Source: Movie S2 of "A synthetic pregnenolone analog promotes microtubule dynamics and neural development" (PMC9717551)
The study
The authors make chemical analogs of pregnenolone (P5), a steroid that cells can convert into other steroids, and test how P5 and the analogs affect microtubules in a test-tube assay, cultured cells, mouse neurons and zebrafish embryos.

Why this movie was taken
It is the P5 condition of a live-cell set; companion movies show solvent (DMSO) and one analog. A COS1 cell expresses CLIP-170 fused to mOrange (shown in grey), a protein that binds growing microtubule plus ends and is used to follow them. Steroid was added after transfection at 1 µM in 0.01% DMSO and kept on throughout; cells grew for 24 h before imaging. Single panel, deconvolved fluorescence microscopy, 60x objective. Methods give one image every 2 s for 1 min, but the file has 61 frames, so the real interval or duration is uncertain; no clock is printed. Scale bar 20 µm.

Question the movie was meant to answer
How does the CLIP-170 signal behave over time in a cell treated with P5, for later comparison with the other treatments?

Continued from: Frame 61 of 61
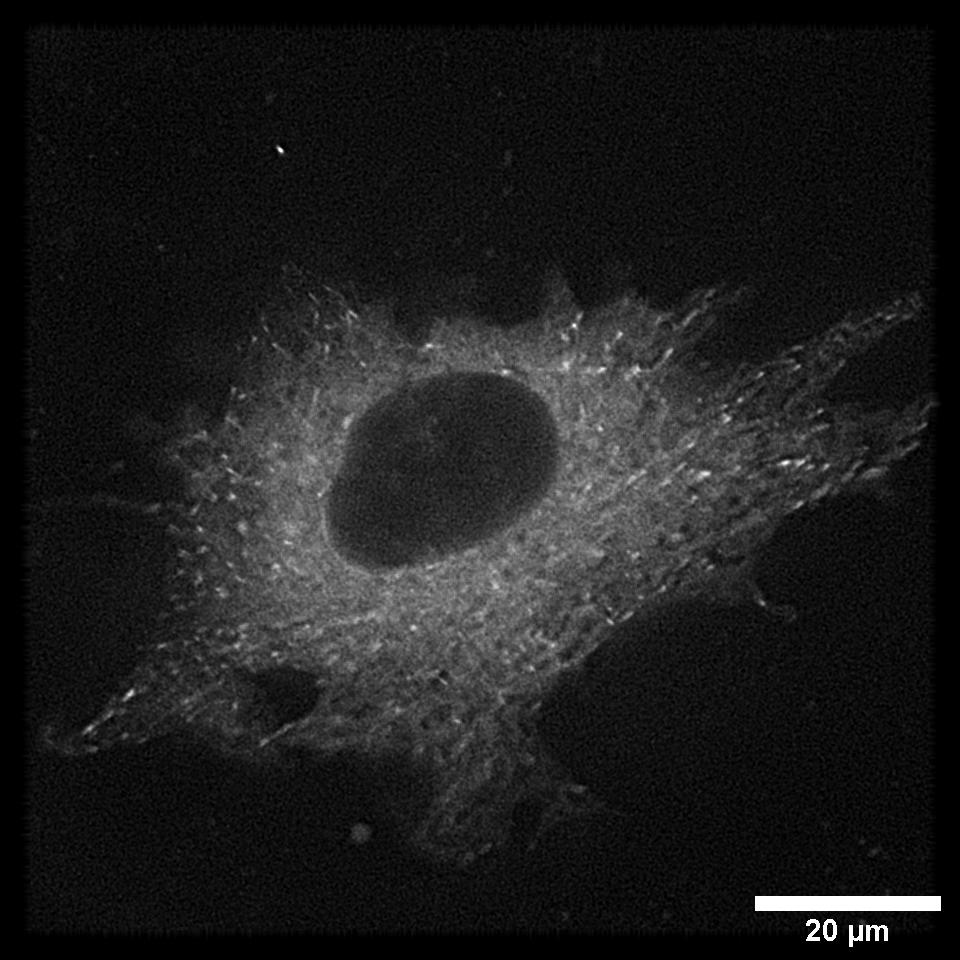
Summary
In this COS1 cell, CLIP-170 binds microtubule plus ends while they grow and leaves when growth stops, so each comet reports a growing end. The cell had been in P5 for about a day, so the movie shows a settled state. Comets advanced a median of about 0.53 µm per frame, the same from start to end, and about 86% of tracked ones headed outward. That is 0.27 µm/s if frames are 2 s apart, close to EB3 comets in HT-1080 cells [about 0.33 µm/s, PMC8606533], and twice that at 1 s; the longer interval, and so a movie of about 2 min, looks more likely. The cell's outline barely changed. Most comets were replaced every eight frames, partly because each cap travels about 4 µm in that time, while a minority could be followed throughout such an interval. They stayed numerous, mostly about 1–2 µm in visible length.

In the long extensions, comets ran along the axis toward the tips, probably on bundled tracks. Growth at the narrow margin above the nucleus came in bouts: around frames 11–15, again building to a crowded row at frame 33 and mostly cleared by 41, and back by 46–49. Two comets then followed one another rightward between nucleus and margin (from about frame 44), one still moving at frame 61. Overall image sharpness held nearly constant, so a general focus shift explains little of this.

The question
The movie answers it largely for this cell. CLIP-170 stayed mainly in short, rapidly renewed comets that move outward at a steady pace (frames 1, 17, 33, 49, 61). It showed no lasting spread along the lattice and no sustained change in speed, length or number beyond what gradual bleaching of about 14% can account for; a few longer streaks were local (frames 41–49).

The same tracking gives about 0.58 µm per frame in the solvent cell, from far fewer comets, and 0.57 in the analog cell, ranges that overlap widely with this one. Average comet length at half height is also similar, about 0.75 µm here and 0.86 µm in both companions. With one cell per condition, different brightness and no before-treatment view, these numbers show neither an effect of P5 nor its absence. Exact speed per second needs the true interval, and lifetime remains uncertain because many tracks break when comets cross.

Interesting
First, one plus end follows another along a corridor between the nucleus and the margin above it (frames 44–61), while others in the same strip grow the opposite way. A shared bundle of mixed polarity or confinement by the nucleus could guide them. I am fairly sure of the motion, less of its cause. Labelling tubulin together with EB3 at faster intervals would show whether ends follow existing microtubules.

Second, growth at that margin comes in bouts, with some comets running nearly parallel to the edge (frame 33). Cortical capture or bending could produce this; a local change in height remains possible. TIRF or volumetric imaging with an adhesion or cortical marker would separate these.

Third, a few streaks reach about 3 µm (frame 49). The one in the upper-left lobe is two ends growing close together at ordinary speed, so faster growth is not needed; for the others overlap is likely but brief lattice binding cannot be excluded. Imaging EB1 alongside CLIP-170 would help: matching EB1 would favour overlapping ends, and CLIP-170 extending behind EB1 would suggest lattice retention.

